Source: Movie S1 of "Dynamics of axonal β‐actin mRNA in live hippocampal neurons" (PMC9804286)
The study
The authors culture hippocampal neurons from 1-day-old MCP × MBS mouse pups and follow single β-actin mRNA molecules in living axons and dendrites. In these mice the endogenous β-actin gene carries 24 MS2-binding sites in its 3′-UTR, and the GFP-fused MS2 capsid protein binds them, so each mRNA can carry up to 48 GFP molecules. Neurons were seeded on one side of a microfluidic device whose narrow channels keep axons apart from cell bodies and dendrites.

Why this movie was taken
It is the dendrite example for the comparison of mRNA movement in dendrites and axons, filmed on the neuron-seeded side. No drug treatment is described. One grey panel of GFP fluorescence, apparently shown inverted (dark is bright signal); compact spots are expected to be labelled mRNA, over diffuse signal in the process. HILO microscopy, 150× objective, stated as 20 frames per second; the printed clock runs from 00:00 to 00:29, read as min:s. The file has 600 frames but only about 300 distinct ones. No scale bar is visible.

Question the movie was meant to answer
How do individual β-actin mRNA particles behave over time in a dendrite?

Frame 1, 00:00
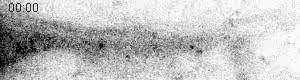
This dendrite holds a few β-actin mRNAs spread along its shaft, the local stock from which actin could be made far from the nucleus. Each transcript leaves the nucleus packaged with RNA-binding proteins. Other work in neurons shows such particles alternating between long rests, short diffusive wandering and motor-driven runs in either direction on microtubules, whose polarity is mixed in dendrites. Resting particles may be tethered to actin or other local structures, and some may be translated there to supply spines and the cortical cytoskeleton.

MCP-GFP bound to the MS2 repeats makes each transcript a compact spot, while unbound MCP-GFP probably gives the diffuse cytoplasmic haze. That haze is strongest where the process widens, probably toward the soma, and thins toward an apparent branching or crossing of processes. Against it stand a strong particle in the mid-shaft, a smaller one near the shaft's edge, and a close pair farther out. The close-up of the thick end shows only grainy signal, so mRNAs there cannot be separated from free coat protein and noise.

Spot intensity alone does not tell one mRNA from several travelling together. A single frame also cannot show motion; the next 29 seconds will test which particles stay, wander or run.

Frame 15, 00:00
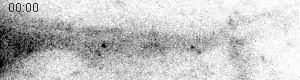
Over this fraction of a second, the brightest β-actin mRNAs mostly hold their places, as expected if they are tethered or confined by crowded cytoplasm. The strong mid-shaft particle shifts by about half its own width away from the thick end, mostly early on, while the inner member of the distal pair stays put. The shift is therefore probably the particle's own local movement rather than drift of the whole dendrite, but it is too short to call a motor-driven run.

The outer member of the pair jitters and varies in brightness beside its neighbour, and the two do not merge or separate. The small mRNA near the shaft's edge sinks in and out of the noise but keeps its site, so its flicker is not evidence of movement or decay. At the thick end, single frames show little but grain. Taken together, though, several faint signals recur at fixed sites within the haze and along its edge, so this part of the dendrite probably also holds resting transcripts.

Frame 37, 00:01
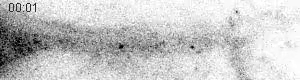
The mid-shaft β-actin mRNA now leaves its resting place and runs along the dendrite, away from the thick end that is probably the soma side. It holds still at first, then advances in the same direction at a fairly even pace, covering about four times its own width in under a second. Such straight progress is hard to get from diffusion, and the inner distal mRNA does not move, which rules out drift of the dendrite. A motor probably pulls the particle along a microtubule. Since dendritic microtubules point both ways, its outward direction does not tell kinesin from dynein.

The inner distal mRNA remains parked, probably tethered, so resting and running transcripts share one shaft. Its outer neighbour also keeps its site, though it is weak in single frames. Near the branching or crossing, a small particle becomes clearer at a place where it was already faintly present, so this is a resting transcript brightening, by depth or noise, rather than a new arrival.

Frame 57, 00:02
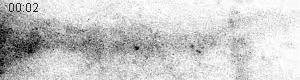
The travelling β-actin mRNA continues outward in an uneven run: it moves quickly at first, slows almost to a halt mid-interval, then steps forward again by the end. It gains about three of its own widths without a clear reversal, so the earlier motor-driven reading holds. The slowdown could mean that its motors briefly detached, met an obstacle on the microtubule or were opposed by motors of the other polarity; its path alone cannot separate these.

The distal pair holds the same spacing, so both transcripts are probably anchored or confined. The outer one becomes clearer while the inner one fades, which fits small shifts through the thin illuminated layer plus noise better than gain or loss of RNA. The small particle near the branching or crossing dims without visibly travelling, perhaps leaving that layer. Near the thick end, a compact spot recurs at about the same place against the haze, a possible resting mRNA.

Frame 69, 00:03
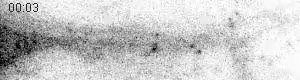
The travelling β-actin mRNA runs outward again without the stall seen before, gaining about four of its own widths in roughly half a second. It advances by nearly equal steps, with no reversal. Recovery of the same direction after a near-halt favours a particle that stays engaged with its microtubule track, probably through several motors, over one that drops off and diffuses. The distal pair again holds its spacing, so the run carries the transcript toward parked mRNAs but has not reached them.

The traveller looks stretched to one side as it draws level with a faint resting mRNA deeper in the shaft. That resident was visible ahead of the traveller at the same place, so the extension is best explained by two overlapping particles, one passing and one parked, rather than by a companion carried along. Another small resting spot lies nearer the opposite edge of the shaft and is not disturbed. The small particle near the branching or crossing reappears where it dimmed, supporting a resting transcript seen intermittently rather than one that travelled away.

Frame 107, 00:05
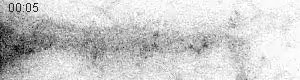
The travelling β-actin mRNA reaches the parked pair and probably runs straight past it, gaining roughly ten of its own widths in about two seconds. It approaches at a fairly even pace, overlaps the inner resting mRNA, which briefly looks stronger and elongated, then emerges beyond the outer one, leaving three spots where there were two. The residents barely move, so this is neither drift nor a local flow sweeping particles along. An exchange, with the traveller stopping and a neighbour departing, cannot be excluded because the spots overlap. The steady timing, though, favours one particle passing on its track while the others stay tethered or confined. In the last tenth of a second it stops advancing, just beyond the pair.

The traveller looks compact again once clear of the deeper mid-shaft spot, which stays behind as expected of a resting transcript. The small mRNA once at the shaft's edge now lies just outside it and has wandered outward by two to three widths before turning back. This slow, indirect path looks more like diffusion, perhaps in a thin side process, than a run. The particles near the branching or crossing stay in place.

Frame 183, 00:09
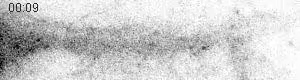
The outward run has stopped: the β-actin mRNA that probably ran past the parked pair now rests just beyond it for the whole interval, nearly four seconds. It makes only a small adjustment across the shaft and a slight creep back, so transport has given way to tethering or tight confinement. Its motors may have detached, or a local anchor such as actin may have caught the particle; this view cannot say which, nor whether translation has begun.

The inner resident dims but keeps its place. Its outer neighbour does not: around 00:07 it stretches, and the signal that follows is weaker, with its clearest part about one width closer beneath the inner mRNA and a faint streak reaching toward the halted particle. One mRNA may have shifted, or two transcripts that shared one spot may be coming apart.

Beside the shaft, the small wandering particle shifts back and forth without net progress along the dendrite. At the thick end and near the branching or crossing, compact spots recur in place. Resting now dominates, and no new run is evident.

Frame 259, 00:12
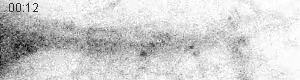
The β-actin mRNA that had halted beyond the pair reverses and runs back toward the thick, probable soma end. It stays at its stop until about 00:10, then leaves after a halt of some five seconds, overlaps the inner resident and emerges on the other side. It covers about twelve of its own widths in a little over two seconds, ending near the mid-shaft edge. The halt site is empty afterwards and the inner resident keeps its place and brightness, which favours one particle passing over a merger; an exchange of identity during the overlap cannot be fully excluded. The speed is close to that of the outward run.

Reversal after a long rest suggests that the particle re-engaged a motor or track of the other direction. In other hippocampal dendrites, microtubules are evenly mixed in orientation (PMC5746200), and β-actin mRNAs show no memory of direction between runs (PMC5783941). The halt was therefore a pause, not lasting capture.

Behind it, two faint spots about one width apart now occupy the outer neighbour's place and the site beneath the inner resident, supporting two transcripts there. The small particle outside the shaft moves farther away and is lost.

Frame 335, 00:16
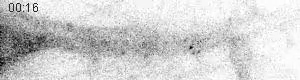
The returning β-actin mRNA finishes its inbound run and parks again, at the mid-shaft edge. In the first 0.8 seconds it moves another three to four of its own widths toward the thick end, then stops abruptly at about 00:13. For the remaining three seconds it stays within about half a width, bright at first, then weaker and variable. The switch is as sharp as at the first halt: a steady run, probably motor-driven, gives way at once to tethering or tight confinement. Since its path joins the run that came back past the distal pair, this dendrite probably carries the same mRNA in both directions, as mixed microtubule polarity allows.

The inner distal resident stays anchored. Beside it, the two faint spots remain about one width apart, each weaker than the outer neighbour was at the start. Neither lies where the outward traveller halted, and that site stays empty, so nothing suggests a transcript was left there. Spots at the thick end, in the deeper mid-shaft and near the branching or crossing also recur in place.

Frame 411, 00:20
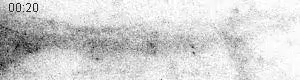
The β-actin mRNA parked at the mid-shaft edge sets off again toward the thick end that is probably the soma side, after resting for about three seconds. From about 00:16 to 00:19 it covers some seventeen of its own widths in three seconds, with no reversal or stall, following the dendrite's curved edge. This is its longest uninterrupted run, at a speed close to those of the earlier ones, so its stop was again a pause rather than lasting capture. The steady, directed travel fits a motor on a peripheral microtubule.

The run ends sharply at the edge of the thick end. There the mRNA stays compact and still for the last half second or so, just beside a signal that already rested at that edge. Two distinct spots remain, so it stopped next to the resident without visibly joining it.

On its way the particle passes over a faint mRNA at the shaft edge, which is there before and after and so is a resting transcript, not an arrival. The inner distal resident shifts by less than half its width and its two faint neighbours stay. Transport of one particle leaves the others resting.

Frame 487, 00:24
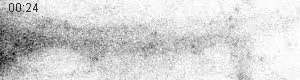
The β-actin mRNA that stopped at the edge of the thick end rests there for most of this interval, then runs on toward the probable soma. It holds one site, beside the resting mRNA just ahead of it, until about 00:23, a pause of a little over three seconds. It then passes that resident and gains about five of its own widths in just over a second, somewhat more slowly than in the earlier runs. The resident remains at its place. So the inbound movement resumes after each stop in the same direction, which suggests repeated brief capture or loss of motor drive along one route, rather than delivery to a final site.

Elsewhere resting dominates. The inner distal resident weakens and recovers but does not leave, and its two faint neighbours persist close by, with changes in strength that fit depth or noise better than departure. The faint mRNA at the shaft edge behind the runner and the small spots near the branching or crossing also recur in place. One moving transcript thus travels through a population that is otherwise still.

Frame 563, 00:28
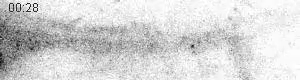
The inbound β-actin mRNA completes its run in the first half second, reaching the border of the filmed region on the probable soma side at about 00:24, where it is lost. It probably travels on beyond view; whether it enters the soma cannot be seen. Nothing comes back along its path afterwards.

From then on the dendrite's mRNAs stay parked, and no transcript makes a clear run. The inner distal resident shows this best: its brightness varies, but it holds within a fraction of its own width for the whole interval. Such tight confinement beside a track that carried another particle past it suggests tethering, perhaps to actin. Its two faint neighbours also stay, about one width apart, and the small spots near the branching or crossing flicker in place.

At the thick end, signals recur at two fixed sites, one in the haze and one nearer the edge. Both were there while the runner passed, so they are residents and not the runner come to rest. The site where it had paused is now empty. A brief stop therefore left no lasting deposit, as expected if pausing is reversible.

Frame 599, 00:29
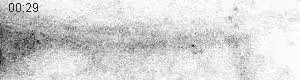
The dendrite ends the movie in its resting state: no β-actin mRNA makes a clear run in this last second or so. The inner distal resident holds its site throughout, weakening twice and returning sharp at the same place. This further supports tethering or tight confinement, with small shifts in depth or noise causing the fading. Its faint neighbours and the small spots near the branching or crossing recur in place.

At the thick end, the two recurring signals persist in the haze, though single frames often lose them. The compact spot seen slightly farther from the probable soma at the very end lies close to a site where a faint signal already rested, so it is probably a resident coming up out of the noise rather than a new arrival. Nothing marks the return of the mRNA that ran out of view toward the soma.

Resting in place and intermittent, probably motor-driven travel thus coexist here. That combination could let a few transcripts sample the dendrite while others stay as local stock, but translation itself is not reported by this label.

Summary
In this dendrite, most β-actin mRNAs rest, while one particle probably makes nearly all the long-range travel. MCP-GFP marks each particle as a compact spot above haze that is probably free coat protein. From about 00:01, a mid-shaft mRNA ran away from the thick, probable soma end, nearly stalled once, passed the distal pair and halted just beyond it at about 00:05. After some five seconds it reversed, ran back past the pair and stopped at the mid-shaft edge at about 00:13. It rested three seconds, ran along the shaft edge to the thick end (00:16 to 00:19), rested about three seconds more, then ran out of the filmed region by about 00:24. Its sustained runs went at broadly similar speeds, about four to six of its own widths per second. The inner distal mRNA stayed within about half its width throughout, and many fainter spots also kept their sites. Motors on microtubules of mixed polarity, with reversible local tethering, would explain this, but neither is labelled. Flicker of residents probably reflects depth or noise, and translation is not reported.

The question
The movie answers the question well for one particle and partly for the rest. An mRNA can alternate steady runs with rests of several seconds, reverse after a rest, and restart in the same direction. Its path can be checked at 00:00 (mid-shaft), 00:02 (farther out), 00:09 (beyond the pair), 00:15 (mid-shaft edge), 00:17 (running along the edge) and 00:22 (edge of the thick end). Most others stay confined for the whole 29 seconds. A third behaviour is slow wandering: a small particle left the shaft's edge and drifted a few widths outside it before being lost at about 00:11. Other work on β-actin mRNA in dendrites likewise finds runs and long-tailed rests, no directional memory, and fewer runs when microtubules are disrupted (PMC5783941). Overlap with the inner resident, twice, leaves a small chance of exchanged identity. One dendrite with one main traveller cannot give run frequencies or the comparison with axons, and without a scale bar its speeds stay in particle widths.

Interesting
1. The mRNA halted within a few particle widths of the parked pair, then reversed. This could be a local docking site, perhaps near a synapse, that holds it only briefly. The halt and return are well supported; a shared site is a guess from one event. Test: co-image synaptic and actin markers, map many stops, and perturb actin.

2. All three stops, of about five, three and three seconds, ended with a run toward the probable soma, the last two runs continuing the same way. Three events cannot show a bias, but a motor or track change at the first stop would explain it. Test: label microtubules with their polarity, collect many rests, and inhibit kinesin or dynein separately.

3. The inner distal mRNA kept its site, but at about 00:07 its outer neighbour stretched, and afterwards two fainter spots lay about one width apart. Two transcripts that shared one spot may have separated, which would make spot counts an underestimate. Confidence is moderate for the change, low for the cause. Test: calibrate single-mRNA brightness and use volumetric tracking, with a nascent-peptide reporter to ask whether confinement accompanies translation.

